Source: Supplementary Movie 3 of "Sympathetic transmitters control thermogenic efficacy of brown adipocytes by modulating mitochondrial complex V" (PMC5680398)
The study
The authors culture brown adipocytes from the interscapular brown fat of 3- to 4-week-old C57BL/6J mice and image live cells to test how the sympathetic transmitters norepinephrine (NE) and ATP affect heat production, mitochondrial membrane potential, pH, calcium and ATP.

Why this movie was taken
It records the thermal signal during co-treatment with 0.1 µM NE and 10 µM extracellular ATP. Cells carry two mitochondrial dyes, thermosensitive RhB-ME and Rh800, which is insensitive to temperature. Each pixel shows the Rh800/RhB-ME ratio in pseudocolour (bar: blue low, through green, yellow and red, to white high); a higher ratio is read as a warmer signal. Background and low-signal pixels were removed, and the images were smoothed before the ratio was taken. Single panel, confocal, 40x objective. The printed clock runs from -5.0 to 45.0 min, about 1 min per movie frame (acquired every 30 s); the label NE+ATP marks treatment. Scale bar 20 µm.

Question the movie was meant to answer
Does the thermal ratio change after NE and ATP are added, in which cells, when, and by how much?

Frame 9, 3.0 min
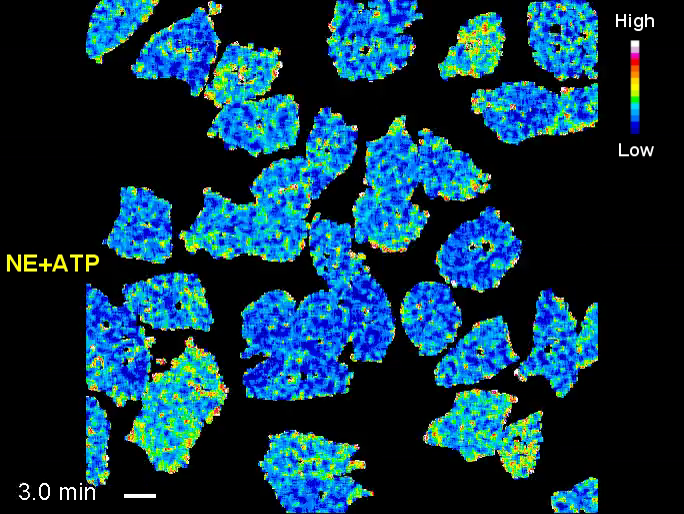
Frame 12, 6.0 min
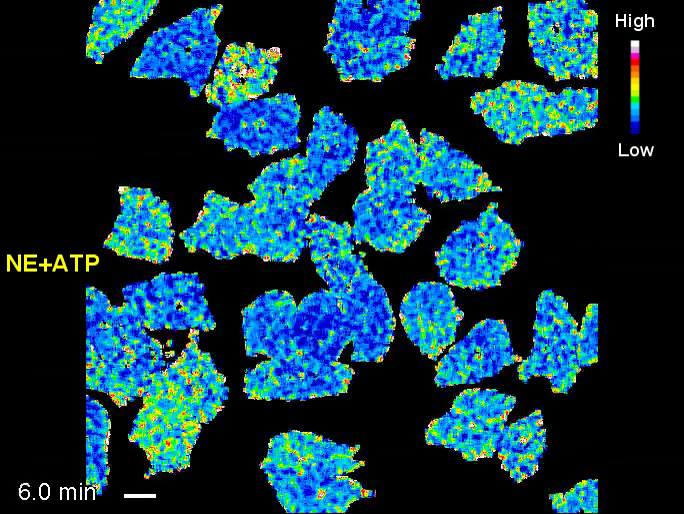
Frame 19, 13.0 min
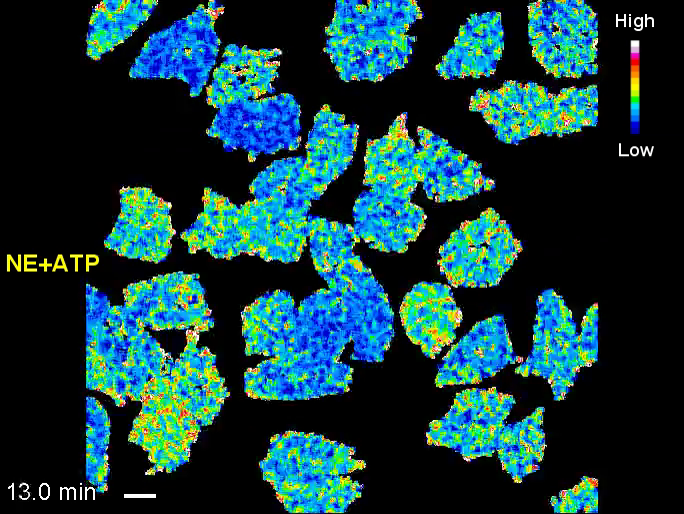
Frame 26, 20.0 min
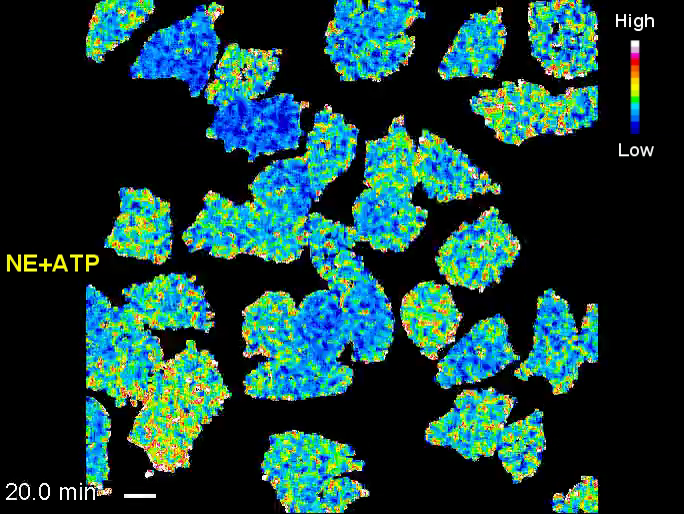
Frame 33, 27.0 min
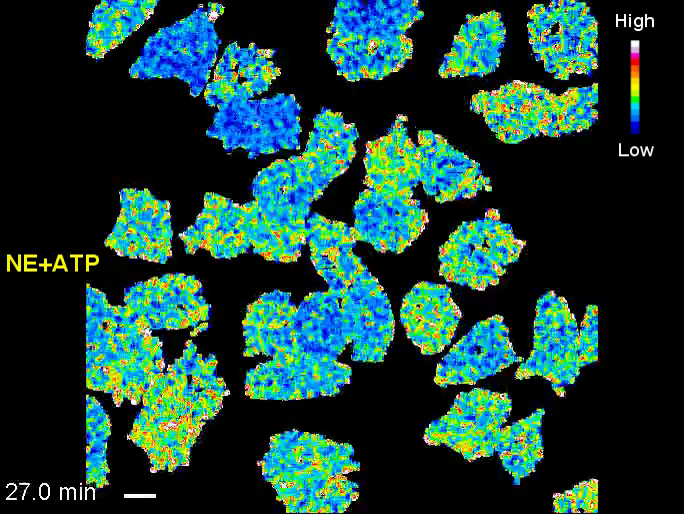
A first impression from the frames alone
The two clearest hyperpolarising, non-warming cells both touch the same early, strongly depolarising cell. Both flanking cells stay uniformly low in ratio from about 6 to 45 min, while the small cell between them jumps at 3 to 6 min. The dye measurements in my notes show that the middle cell loses most of its RhB-ME as both neighbours build up both dyes for the rest of treatment. Only two of 34 cells end flat, and both border one early depolariser, so the pairing may not be chance. Two explanations are possible, both inference. The flanks may be an intrinsic low-UCP1 class that respires harder or reverses ATP synthase, as proposed in other work. Alternatively, the depolarising cell may affect its neighbours through released dye, a metabolite or a paracrine signal. Against a general neighbour effect, cells bordering the large lower-left responder warm or follow it rather than hyperpolarise.

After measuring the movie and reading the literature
Two dye-gaining fat cells flank one dye-losing cell
In one field of brown fat cells given noradrenaline and ATP, two of the four cells that kept gaining mitochondrial dye lie on either side of one of five cells that lost it early, but a second field given noradrenaline alone shows no such pairing, so chance is the likelier reading and no influence between the cells has been tested.

The tests that would settle this, blocking cell coupling or purinergic signalling and filming a second noradrenaline-plus-ATP field, cannot be run on these movies. What follows is pattern, not cause.

Brown adipocytes given noradrenaline split into cells that lose mitochondrial potential and read warmer, and cells that gain potential and stay flat. The first reader noticed that two flat, dye-gaining cells lie on either side of one early loser.

The three cells behave much as described. The middle cell's ratio peaks at 5 to 6 min and then mostly falls back; both flanks stay flat or slightly low. In the raw channels the middle cell halves its RhB-ME by 6 min, and the flanks climb to 1.9 and 2.6 times baseline. But four of 36 cells, not two, fail to rise in ratio, two of them noisy; a third strong gainer has no contact; a dark cleft of 4 to 5 µm separates the upper flank from the middle cell; and part of the 3-min rise is shared by nearly the whole frame.

Is the pairing more than chance? Two of four lasting gainers adjoin an early loser, the same one; one of five early losers has such neighbours. Contact counts do not exceed chance convincingly (P 0.09 to 0.56), less so with strict contacts (0.36 to 0.44). Against my reading, the three strongest gainers are closer to early losers than chance (P = 0.012; all four, 0.057), and a test shaped to this arrangement gives 0.006. These were uncorrected, definition-dependent and chosen after the pattern was seen. In the only other field, noradrenaline alone, 12 of 30 cells gain, half without contact, and are no nearer to losers than chance. That is a different treatment, with looser loser cutoffs.

Direct dye hand-over is too small to be the main source: the flanks gain roughly eight times the RhB-ME and seventeen times the Rh800 lost by the middle cell, in display units. The upper flank gains less on its near side, the lower slightly more. Gain starts when other cells across the field also gain. A diffusible signal would escape most of these checks.

I judge an independent response of each cell plus chance layout about 75% likely, a neighbour effect about 15%. The split itself is reported and plotted in the source (Figs 1 and 3) and attributed to complex V, although some oligomycin-treated cells in Fig. 2h still gain potential. No adjacency was found in the passages and figures examined. The nearest coupling result is calcium signalling in perivascular fat.

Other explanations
1. Neighbour effect of the early loser (metabolic, paracrine or gap-junction). About 15%. FOR: P = 0.012 and 0.006 above; adipocyte coupling is in print. AGAINST: 0 of 1 other field, lone gainers, 4 of 5 early losers without a gaining neighbour, cleft at the upper flank, no consistent near-side gradient, neighbour correlation slightly positive and non-significant (0.11 and 0.10). A diffusible signal need not leave a gradient inside a cell or require contact, so these do not exclude it. Untested by any block.

2. Direct dye hand-over. About 3%. FOR: loss and gain start within about 2 min; the lower flank gains slightly more on its near side (RhB-ME 2.50x vs 2.24x). AGAINST: by 44 min the flanks gain about 540,000 RhB-ME units while the middle cell is down about 66,000 (at most 78,000 at the sampled times), roughly 8-fold; Rh800 349,000 against 21,000, roughly 17-fold. Gain goes on for over 30 min after loss ends. The upper flank gains less on its near side (1.75x vs 1.89x). Display units may not be linear. This excludes hand-over as the main source, not a small contribution.

3. Focus, bleaching or display artefact. About 4%. Both dyes rise in these cells while most cells lose RhB-ME, with droplet edges staying sharp. Frame 9 has a whole-field ratio offset. Two-dye rise is read as potential; no independent reporter was used here.

4. Low-UCP1 class. Concerns why flanks gain, not the pairing; untested here. The paper shows a hyperpolarised cell with high UCP1 (Fig. S2g) and prefers complex V pumping. Against that being complete: Fig. 2h still plots several oligomycin-treated cells at positive potential change.

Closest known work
Nearest, PMC5680398 (source; opened): same cells and same two populations, with flat ratio in hyperpolarising cells. Left as new: only that 2 gainers sit beside 1 early loser in one field.
PMC9449420 (opened, passages): same group; CL316,243 gives both populations; NE plus oligomycin gives thermogenic responses in almost all cells. No neighbour analysis in passages returned.
PMC5719795 (opened, passages): the dye-thermometry method; both dyes accumulate with potential. No neighbour effect in passages returned.
PMC13204437 (opened, passages): gap-junction coupling in perivascular fat shapes NE calcium responses and calcein recovery. Same: adipocyte neighbours can be coupled. Differs: tissue, calcium readout, and shared rather than opposite responses.
PMC5540980 and PMC7723269 (search listings only, not opened): connexin 43 and mitochondrial integrity in brown fat; UCP1-high and UCP1-low brown adipocytes.

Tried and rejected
Colour-bar inversion failed first and was redone (25). Watershed (10) split several touching cells badly, so traces use hand-placed circular ROIs; the dye budget and near/far test use watershed masks of the three focal cells. Contact graphs were drawn by eye from overlays, with gaps up to about 8 px counted; I therefore added a stricter graph and a graph-free distance test (37), which disagree (P 0.36-0.44 and 0.012-0.057 at the strict loser cutoff). Loser cutoffs in the NE-alone field had to be looser (below 0.95 or 1.05 at 6 min) because losses are slower, so the fields are not scored identically. No multiple-test correction was applied. The faint stromal cell 38 was left out; it also gains RhB-ME (4.9x at 44 min), from a very low baseline. Figs S1 and S2 were not scored for adjacency.

